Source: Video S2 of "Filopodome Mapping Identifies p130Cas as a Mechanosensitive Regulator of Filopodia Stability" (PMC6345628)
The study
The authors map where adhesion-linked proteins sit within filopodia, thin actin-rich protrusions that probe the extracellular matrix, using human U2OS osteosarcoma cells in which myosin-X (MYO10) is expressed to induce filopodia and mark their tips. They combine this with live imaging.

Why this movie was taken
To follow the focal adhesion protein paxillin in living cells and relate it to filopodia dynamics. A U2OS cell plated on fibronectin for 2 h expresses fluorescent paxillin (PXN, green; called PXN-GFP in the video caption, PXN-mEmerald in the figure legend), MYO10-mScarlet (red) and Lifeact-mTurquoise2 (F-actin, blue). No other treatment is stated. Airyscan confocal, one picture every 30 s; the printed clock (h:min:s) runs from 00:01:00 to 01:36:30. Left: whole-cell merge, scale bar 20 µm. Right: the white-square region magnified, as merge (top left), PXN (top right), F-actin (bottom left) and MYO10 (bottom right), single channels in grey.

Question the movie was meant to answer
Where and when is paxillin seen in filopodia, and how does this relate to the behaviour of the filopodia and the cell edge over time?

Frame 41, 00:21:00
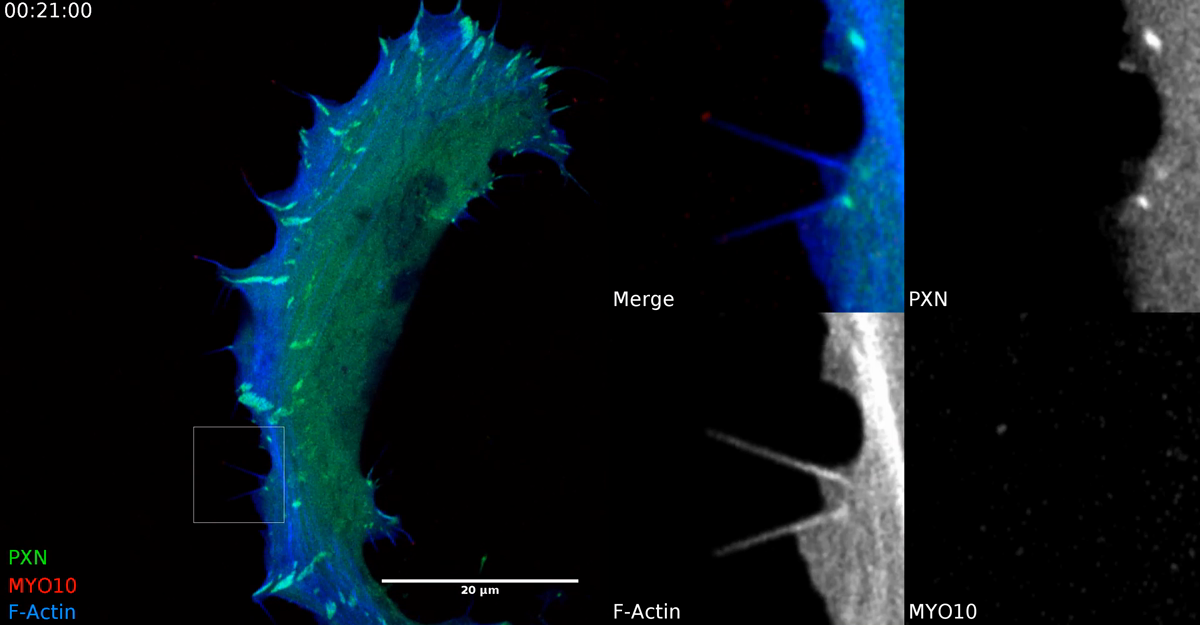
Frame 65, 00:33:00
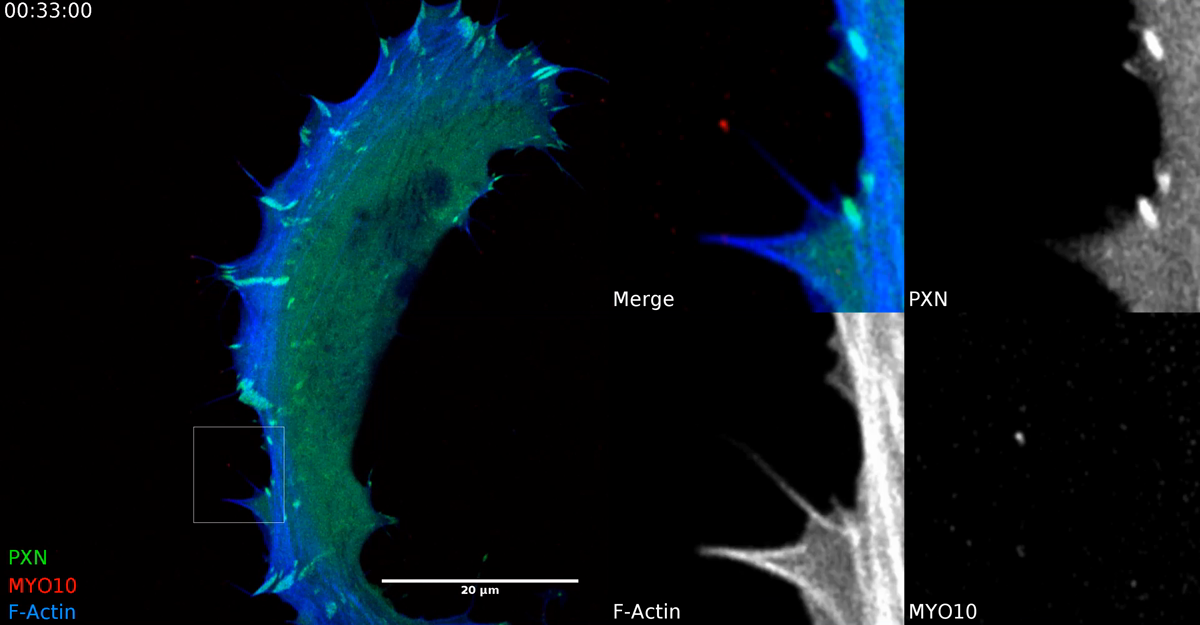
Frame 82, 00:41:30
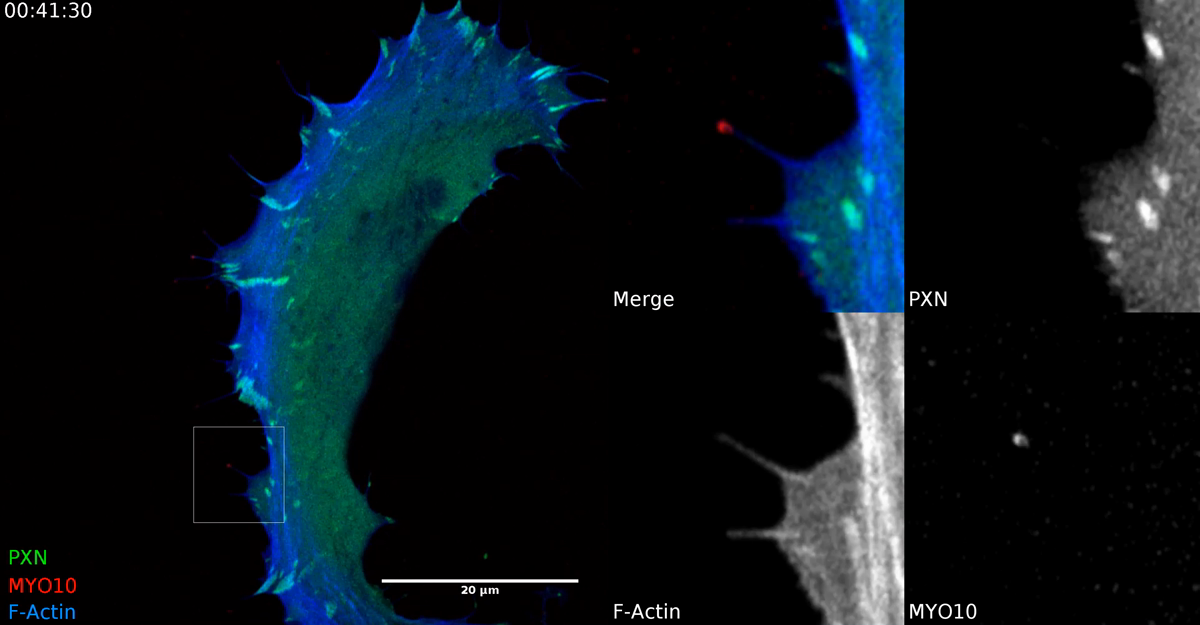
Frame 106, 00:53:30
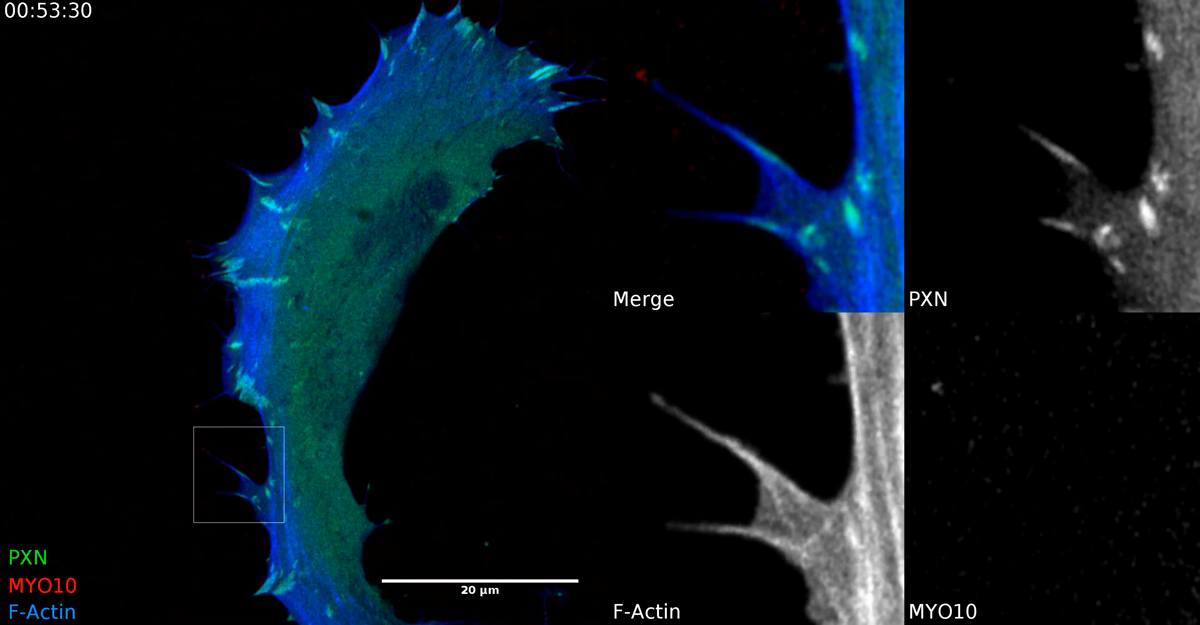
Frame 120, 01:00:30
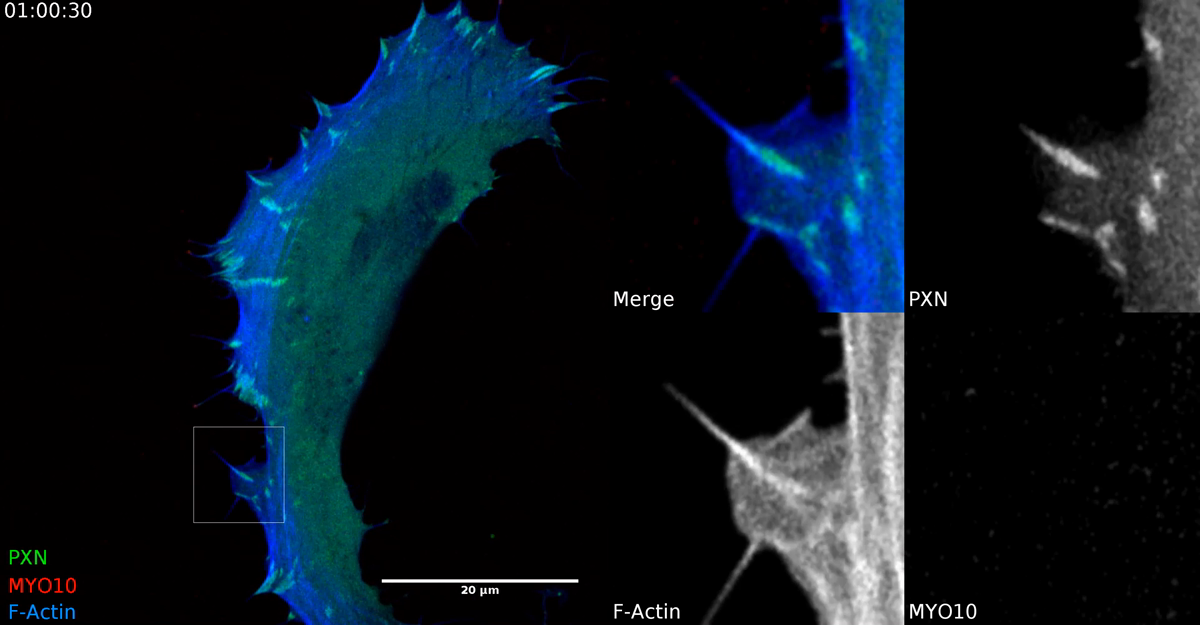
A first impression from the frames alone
Paxillin first flickers at the anchored tip when a second MYO10 filopodium joins it. Seen: the upper tip stays put from about 00:24:00 without lasting paxillin. At 00:36:00 a second MYO10 tip lies beside it, by 00:37:00 the two shafts look merged, and the surviving MYO10 spot is brighter at 00:39:00. The notes record faint tip paxillin from 00:36:00 and a shaft streak afterwards. Inference: fusion could add MYO10, active integrin or a thicker load-bearing bundle, pushing a paxillin-poor tip adhesion past a recruitment threshold. The notes treat the merger and the later streak as separate events. There is one instance, and the later sheet retreat is a competing trigger.

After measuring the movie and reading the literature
Paxillin flickers more after two filopodia join
When a second filopodium swept into one anchored filopodium, the anchored tip gained myosin-X and its weak paxillin flashes became stronger and more frequent, but weak flashes had come earlier and one nearby filopodium gained both proteins with no visible merger, so joining is not required.

An anchored filopodium in this U2OS cell meets a second one, and the reader proposed that joining them triggers paxillin recruitment. The cause cannot be tested from one merger, and the comparisons available do not support it as a requirement. The events themselves are largely real.

The upper tip is fixed from about frame 47. The lower filopodium meets its shaft at frame 70, overshoots at 71, and one shaft remains at 72-73. MYO10 at the surviving tip rises from about 8,700 to 20,300 units, close to the two separate tips combined at frame 71. Pooling is an inference; MYO10 is known to run to the surviving tip when filopodia fuse (PMC5651867). Tip paxillin exceeds 5 grey levels in 13 of 17 frames afterwards against 3 of 23 before. Empty controls stay at zero.

This was not the first flicker. The same tip carried paxillin dots at frames 60, 61 and 63, before contact, and a cluster lay on the shaft at 42-45. Shaft actin returns to its earlier range by 75-79, and lasting shaft paxillin waits until about 88-91.

The most informative comparison is one unmerged neighbour in the whole-cell panel. It settles at about frame 73 and, with nothing visibly joining it in frames 66-113, its tip MYO10 rises 2.6-fold and tip paxillin more than fivefold, followed by a shaft streak at 112. This is the refuting case the reader specified (1 of 1 measured), at lower resolution. In another convergence, at frames 70-72, no tip paxillin is visible, though those filopodia were short-lived and were judged by eye.

Some measurements go the other way. The merged tip changes as a step at frame 71, best for both proteins, whereas the neighbour rises as a ramp. A side branch joining the lower filopodium coincides with shaft paxillin there, although the paxillin begins extending before the branch joins. So merger may have sharpened the change in this tip.

The best account is the source paper's: stable filopodia show paxillin briefly at the tip, then in the shaft. Lamellipodium movement is a likely co-factor: the sheet advances just after the merger and retreats as the streak builds, as in integrin shaft adhesions (PMC4167701). Figure 5A jumps from 29 to 50 min and omits the merger; Figures S2 and S3 show fixed cells without it. What is left as new is a single coincidence of merger and stronger flicker. Deciding it needs many filopodia with unclipped intensities; the other movies opened lack paxillin.

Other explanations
(a) Merger drives the extra paxillin here by adding MYO10, active integrin or load. FOR: step timing, additive MYO10. AGAINST: earlier dots, unmerged neighbour, no lasting actin thickening, no MYO10-PXN correlation. About 18%; integrin and load were not measured.
(b) Lamellipodium cycles. FOR: exposed shaft shortens from about 120 px (frame 73) to 77-96 (75-83), then lengthens as shaft paxillin builds; the neighbour's brightest tip paxillin (108-111) coincides with sheet advance; PMC4167701. AGAINST: dots at 60-63 and 71 precede that advance. Likely contributor to the shaft streak; part of the best explanation.
(c) Focus or tip height. FOR: shaft actin fades and returns; could give a joint step in both colours. AGAINST: MYO10 stays high for about 20 frames at a fixed place, with no frame-wise PXN correlation. About 12%.
(d) Bleed or display artefact. AGAINST: MYO10-bright frames 65-66 have no PXN, 75 and 78 almost none; empty controls zero. About 5%; clipping does exaggerate on/off flicker.
(e) Shafts only crossed and the second withdrew: at 72 a dim MYO10 spot stays at (120,82) with no visible actin. True fusion cannot be proved from these images; this bears on the word 'merger', not on the paxillin count.

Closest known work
Nearest: PMC5651867 (opened): when a short filopodium fuses with a longer one, its tip MYO10 runs to the surviving tip (237 nm/s, n=47) and the merged filopodium is described as thicker. Same: MYO10 pooling at merger. Differs: Arp2/3 followed, not paxillin. Left as new: only that paxillin flicker rose at the same time, in 1 tip.
PMC6345628 (source): same brief tip paxillin, then shaft clustering in stable filopodia; no merger.
PMC4167701 (opened): filopodia integrin shaft adhesions mature only with local lamellipodium protrusion-retraction; cites paxillin recruitment coinciding with lamellipodium advance, and poorly attached filopodia fusing with neighbours. Same rival trigger; no merger-triggered recruitment in passages read.
PMC8456781 (opened by keyword): MYO10 and talin activate integrin at tips. Background.
PMC6689027 (abstract only): force-dependent adhesion of MYO10 filopodia.

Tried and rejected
Automated MYO10 tracking in the left panel was swamped by the white box lines and not used; neighbours were followed in hand-placed windows. The brief rise in shaft actin was not taken as bundle thickness alone, since focus can cause it. No two successive frames are exact copies over the whole picture (smallest mean difference 1.39), but frames 122-123 give identical values at the neighbour tip, after its first paxillin gain. The upper cluster of filopodia was too crowded to score mergers. The second convergence was judged by eye only. Panel registration was fixed by correlation. mmc7 (FMNL3) was opened but not analysed; mmc2 was not opened.

